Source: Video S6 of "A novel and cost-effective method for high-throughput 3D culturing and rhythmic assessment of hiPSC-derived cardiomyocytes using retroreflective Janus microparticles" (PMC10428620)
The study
The authors culture cardiomyocytes derived from human induced pluripotent stem cells as a flat 2D layer or as 3D spheroids on two kinds of plate, and test whether particles attached to the cell surface can be used to assess cell rhythm with an ordinary microscope, a camera and white light.

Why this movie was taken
It is the 2D culture (Matrigel-coated dish) sample, as raw video before tracking analysis. No drug is mentioned for it. Retroreflective Janus microparticles (about 1.5 µm silica, one half metal-coated, carrying anti-connexin 43 antibody to bind the cell surface) were added for 1 h; they send light back towards its source. There is no fluorescent marker. Methods: inverted microscope, 20x objective, 10 frames per second, 1 min recordings; a supplementary figure legend mentions 24 fps, so the timing of this file is unsure. No scale bar or clock is visible in the supplied frames.

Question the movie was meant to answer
Do the position and brightness of the particles on the 2D cells change over time, and if so, with what pattern?

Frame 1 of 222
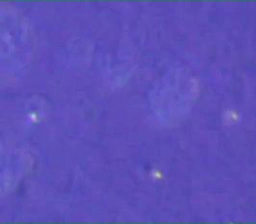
These are human cardiomyocytes made from induced pluripotent stem cells, cultured as a flat layer anchored to Matrigel. Such cells are known to be immature and usually to fire spontaneously: each action potential admits calcium through L-type channels, more calcium leaves the sarcoplasmic reticulum, and sarcomeres shorten until calcium is pumped away. Gap junctions containing connexin 43 pass the depolarisation to neighbours, so a connected layer can beat together.

The unlabelled cells give little contrast here. Their borders and striations cannot be resolved, and the faint, broad, rounded textures are probably thicker cell bodies or nuclear regions. Three well-separated Janus particles return light strongly and serve as surface markers, presumably held by their anti-connexin 43 antibody, though one frame cannot prove attachment or identify the cell carrying each.

If the cells contract, their membranes should pull the particles sideways and back, while tilting of the metal cap or a change in height could alter brightness. Repeated, synchronous excursions would point to a coupled beat; irregular wandering would suggest loose particles. The particles already differ in brightness, which probably reflects cap orientation or focus rather than contractile strength. Whether the cells are now contracted or relaxed cannot be told; this frame is only the positional reference.

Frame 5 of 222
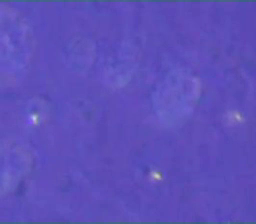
The layer is deforming, most likely as a contraction gets under way nearby. The right-hand particle and the large textured cell body beside it shift the same way, away from the left-hand particle, mainly between frames 2 and 4, and then nearly stop; the cell body goes about half as far. The left particle follows less than half as far as the right. The lower one moves downward until frame 4 and has turned back upward by frame 5. Stage drift would carry everything equally, so these unequal and opposed shifts suggest local strain. The shared direction of particle and cell body also supports the idea that this particle is riding on the layer.

Underneath, actomyosin is probably changing its pull on cells tethered to Matrigel and to one another, so each site moves according to local tension and anchorage. Cells shortening nearby could drag or stretch passive neighbours in the same way.

Particle brightness varies only modestly, so it gives no clear evidence of cap tilting yet. Without a clear return at all sites, this is not yet a beat.

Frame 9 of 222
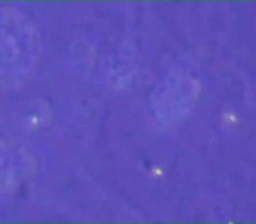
The layer now contracts and begins to relax, the first clear reversal of motion. Between frames 5 and 7 the lower and right-hand particles and the large left-hand cell body draw inward toward the middle of the field, which uniform stage drift cannot explain. By frame 9 the lower and right-hand particles have moved partly back, while the left-hand cell body stays displaced. The outward shift in frames 2–4 therefore came just before this inward pull and ran against it, as if neighbours that shortened earlier first stretched these cells.

Probably a calcium rise engaged the sarcomeres, and the partial return reflects calcium removal and elastic recoil of the cells and their anchorage. Similar timing at separate sites fits electrical coupling, though mechanical dragging could contribute.

The left particle travels far less than the others but dims to about a third at frames 7–8 and brightens again by 9, while the others stay bright. This argues against lamp flicker and suggests that its cell surface tilted the metal cap or changed height. Rhythm still requires repeats.

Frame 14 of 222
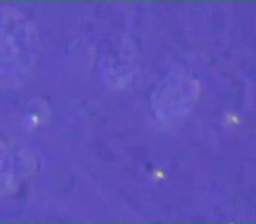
The layer finishes relaxing and settles into a rest phase between beats. The lower and right-hand particles keep moving outward, away from the middle of the field, until about frames 11–12, then barely move through frame 14. The large left-hand cell body also seems to ease back slightly, though its faint edge makes this less certain. Inward shortening took about two frames, while the return took about four and slowed toward its end, as expected for a cardiac twitch.

Probably calcium is being returned to the sarcoplasmic reticulum by SERCA and expelled by sodium–calcium exchange, so myosin heads detach and stretched titin, neighbouring cells and matrix anchorage pull the cells back to resting length. In immature cardiomyocytes, slow pacemaker depolarisation commonly fills such pauses, but voltage is not visible here.

The left particle stays bright throughout the pause, which strengthens the link between its earlier dimming and contraction. One twitch still does not establish a rhythm.

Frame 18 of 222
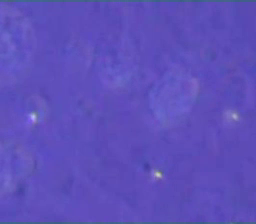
The layer stays at rest through frame 17 and then abruptly deforms as a second beat begins. In the single step to frame 18, the left particle and the large left-hand cell bodies shift outward and upward, the lower particle moves left, and the right particle moves almost straight up. The step is largest at the upper-left cell body and smaller toward the right, which argues against pure stage drift.

Particles and cell bodies now sit almost where they were at frame 1, so the movie probably opened one step into the previous beat and this is the same opening again. Sudden movement after a flat pause fits an action potential triggering calcium-induced calcium release and rapid cross-bridge engagement. Since the left-hand cells move away from the middle here but drew inward later in the first beat, cells beyond the upper left are probably shortening first or pulling harder, dragging these neighbours through cell–cell junctions.

All sites move within one frame, too fast here to resolve conduction. The left particle remains bright, so its dimming does not belong to this opening movement.

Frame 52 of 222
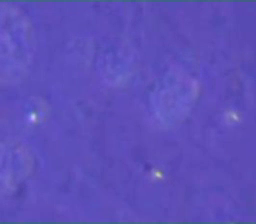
The layer is beating in a repeatable pattern, and frame 52 finds it at the same phase as frames 18 and 35, with particles and cell bodies almost exactly back in place. A cycle of about 17 frames also fits the left particle's dimming, which recurs at frames 24–25 and 41–42 after 7–8, while the others stay bright. That ties it to the beat, probably through tilt or height change at its cell surface. The right particle fades more weakly, by roughly a tenth to a quarter, and earlier, while it is stretched outward.

Each beat has two stages. After the opening step (frame 35), the right particle is carried quickly outward (frames 36–38), then snaps inward with the lower particle by 41; both recover by about 46–48. Probably neighbours shorten first and stretch these cells before they are pulled inward. In other hiPSC-cardiomyocyte layers on rigid dishes, such multiphasic movement occurs although action potentials across the area are alike (PMC9299844).

Such repeatability suggests steady pacemaking and conduction through the layer, though not where it starts. The rate would be about 35 beats per minute at 10 fps, or 85 at 24 fps.

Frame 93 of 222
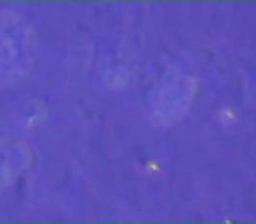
The layer keeps the same beat, and frame 93 catches it near peak contraction, whereas frame 52 caught a beat opening. The left particle dims at 58–59, 75–76 and 93–94, extending the roughly 17-frame cycle. At matched phase, frame 87 nearly repeats frame 52, so the layer shows no clear lasting shortening or loss of attachment.

From rest at 80–85, the left-hand cells shift outward by 87, the right particle moves outward by 91, and the layer snaps inward by 93. The lower particle moves up while the left one moves down, so the field converges rather than sliding as a whole. A fourth particle enters at the lower edge only around each contraction peak, showing that the movement extends beyond this view.

Such regularity probably reflects stable pacemaking and consistent calcium release and reuptake. Gap-junction coupling is likely, but mechanical dragging could still move passive cells. The left particle loses about two-thirds of its light at the peak; the right one loses about a quarter earlier, during its outward stretch. Brightness therefore probably reports local tilt or height change at each site rather than contractile force.

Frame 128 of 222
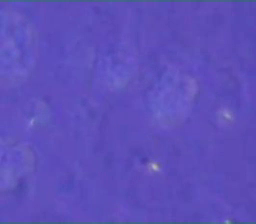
The layer keeps its rhythm: frames 93, 111 and 128 all catch it near peak inward contraction, with particles and cell bodies back in nearly the same places and the left particle dim each time. Spacings of 18 and 17 frames fit steady spontaneous pacing. Slight position differences at the peaks probably reflect sampling each beat at a slightly different phase. No strengthening, weakening or detachment is evident.

After frame 111 the cells recover by about 115 and rest through 119. By 122 the left and lower particles have shifted sideways, and by 124 the right particle is outward; the lower particle then reverses, and the inward pull dominates by 128. Neighbouring cells probably generate these successive pulls.

The left particle stays bright through this opening displacement and dims only with the final inward pull. Sideways travel alone therefore does not explain its dimming. Probably the cell surface tilts or bulges as sarcomeres shorten the cell, or as neighbours compress it.

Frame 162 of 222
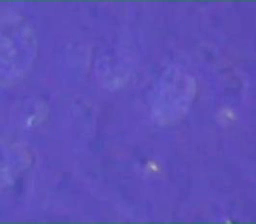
The layer is beating as before, with no sign that its pacing is failing or its cells are detaching. The left particle is dim at 128, 145 and 162, so beats still come about every 17 frames. Counting nine beats from the first dimming gives roughly 17.2 frames, which would account for the one 18-frame gap by sampling alone, without a real pacing change.

At 162 the left-hand cells and right particle lie slightly farther out than at 128, which could suggest weaker shortening. More likely this frame catches the inward pull a little earlier, as that slightly longer cycle predicts.

After the 145 peak, most recoil is over by 147 and the cells rest through 153. A sideways shift follows at 156–158, then the fast inward pull between 160 and 162. Such quick recoil probably reflects efficient calcium removal plus elastic pull from neighbours and matrix. The recurrent opening shift suggests a stable activation sequence, though mechanical dragging could contribute.

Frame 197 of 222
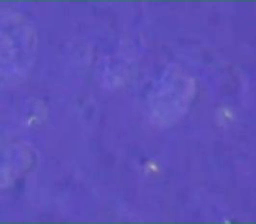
The layer completes two more beats without weakening, and its pacing holds: the left particle dims at 162, 180 and 197, in line with the estimated cycle of about 17.2 frames. At 197 the left and right particles sit slightly farther inward than at 162. This supports the earlier reading that 162 sampled the pull a little sooner, rather than catching a weaker twitch.

Within the beat that peaks near 180, the left particle is bright again by 182, while the lower and right particles finish most of their recoil only by about 184. Its brightness therefore probably marks a brief tilt or height change near peak contraction, rather than tracking shortening proportionally.

The cells rest through 189, shift sideways by 191, and stretch outward on the right by 195 before snapping inward by 197. The preserved order suggests stable activation and calcium cycling. At rest the upper-left cell body and the left particle have crept slightly outward together since the first pause, so this particle shows no visible slippage on its surroundings; slow creep of the layer or a small shift of the field could explain it.

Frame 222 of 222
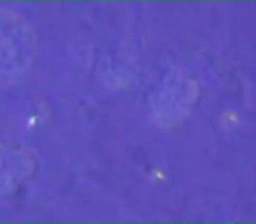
The layer completes one more beat and ends the movie at rest, with particles and cell bodies at frame 222 back where they were at 205–207, about one cycle earlier. Elastic recoil therefore restores the layer within each beat. Over the whole movie the left-hand cells and left particle end slightly farther outward at rest, while the lower particle rests where it began; slow creep, or a small change of field or focus, could explain this.

The left and lower particles shift sideways by 209, and the right one is stretched outward by 211. At 213 the lower particle has already turned inward while the right is still outward, so sites within the layer reverse at different times. Probably regional differences in force, stiffness or anchorage create this offset; conduction delay is possible but unproven.

Contraction peaks at 214–215, when the left particle is dim. At 216 the layer is still partly drawn in and the left particle only partly dimmed, then bright by 217–218, so its surface probably tilts or drops back progressively during relaxation.

Position thus marks each beat at all three particles, brightness strongly at only one and weakly at the right one. The regularity suggests stable spontaneous pacing and calcium cycling, though neither voltage nor calcium was measured.

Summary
This human cardiomyocyte layer contracts and relaxes on its own, tethered to Matrigel and to its neighbours, and carries surface particles with it. The movie shows 13 contraction peaks, from frame 7 to frame 214. The mean cycle is 17.3 frames, varying by only about 0.2 frame, or about 35 beats per minute at 10 fps and 83 at 24 fps. The lower particle's excursion shows no trend toward weakening.

Each beat repeats one sequence. After rest (frame 14), the sites shift abruptly in differing directions (18, 52), most at the upper-left cells; the right side stretches outward, and the layer snaps inward (93, 128, 162). Most recoil takes about four frames. The kymograph supports this: the lower particle moves one way, reverses to its contraction peak, then settles back each cycle. Each beat returns to rest, but over the movie the left-hand cells and left particle creep slightly outward while the lower particle does not; creep of the layer and a small change of field or focus cannot be told apart.

From other work, L-type calcium entry and store release drive the calcium rise in such cells and SERCA reuptake is needed for it to repeat (PMC3069979); elastic recoil probably helps restore length, and connexin 43 gap junctions help synchronise cells. None of these molecular steps is visible here.

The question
Position: yes, clearly. All three particles move and return once per beat, about every 17.3 frames. The kymograph shows this in every cycle for the lower particle, and frames 14, 52, 162 and 222 sample rest, opening, inward pull and rest.

Brightness: yes, but unequally. The left particle dims to about 30–40% of its resting level near peak contraction in all 13 beats, for example at 7–8, 41, 76, 93, 111, 128, 145, 162, 180 and 197. The right particle fades much less, by about 10–15% on average, and earlier, from the opening step until after the inward pull. The lower particle changes by less than a tenth; its fading in the kymograph is mostly because it moves off the sampled line. There is also a slow trend: the right and lower particles lose light over the movie while the left one gains slightly, so gradual tilt or focus change is likelier than lamp fading.

The pattern is therefore regular in frames, but the rate in real time remains unsure. Motion alone also cannot separate active shortening from dragging by neighbours.

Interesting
The cells move in two opposed stages, with several frames between opening and inward peak. I am confident of the sequence, less so of its cause. Other hiPSC-cardiomyocyte layers on rigid dishes show multiphasic contractions although action potentials are uniform, and a model explains this by strongly activated cells stretching weaker neighbours (PMC9299844). That may apply here, since conduction alone seems slow to explain the lag, but the stiffness of this dish is not shown. Wide-field calcium or voltage imaging with traction force microscopy, or the same cells on a soft gel, could test it. Blebbistatin should abolish the motion if myosin drives it, though it also alters calcium buffering and electrophysiology (PMC13481002).

The left particle dims at the inward pull, whereas the right one fades during its outward stretch. Brightness therefore depends on the site, which suggests local tilt or bulging of the cell surface; I am moderately sure, since focus change is possible. Fast z-stacks and uniformly reflective beads could separate rotation from height.

The beat stays regular despite anti-connexin 43 particles on the layer, so any gross disruption of pacing during this recording is unlikely. Subtle coupling effects remain possible, with low certainty either way. Conduction mapping and dye transfer, with control-antibody and bare particles, would test this.

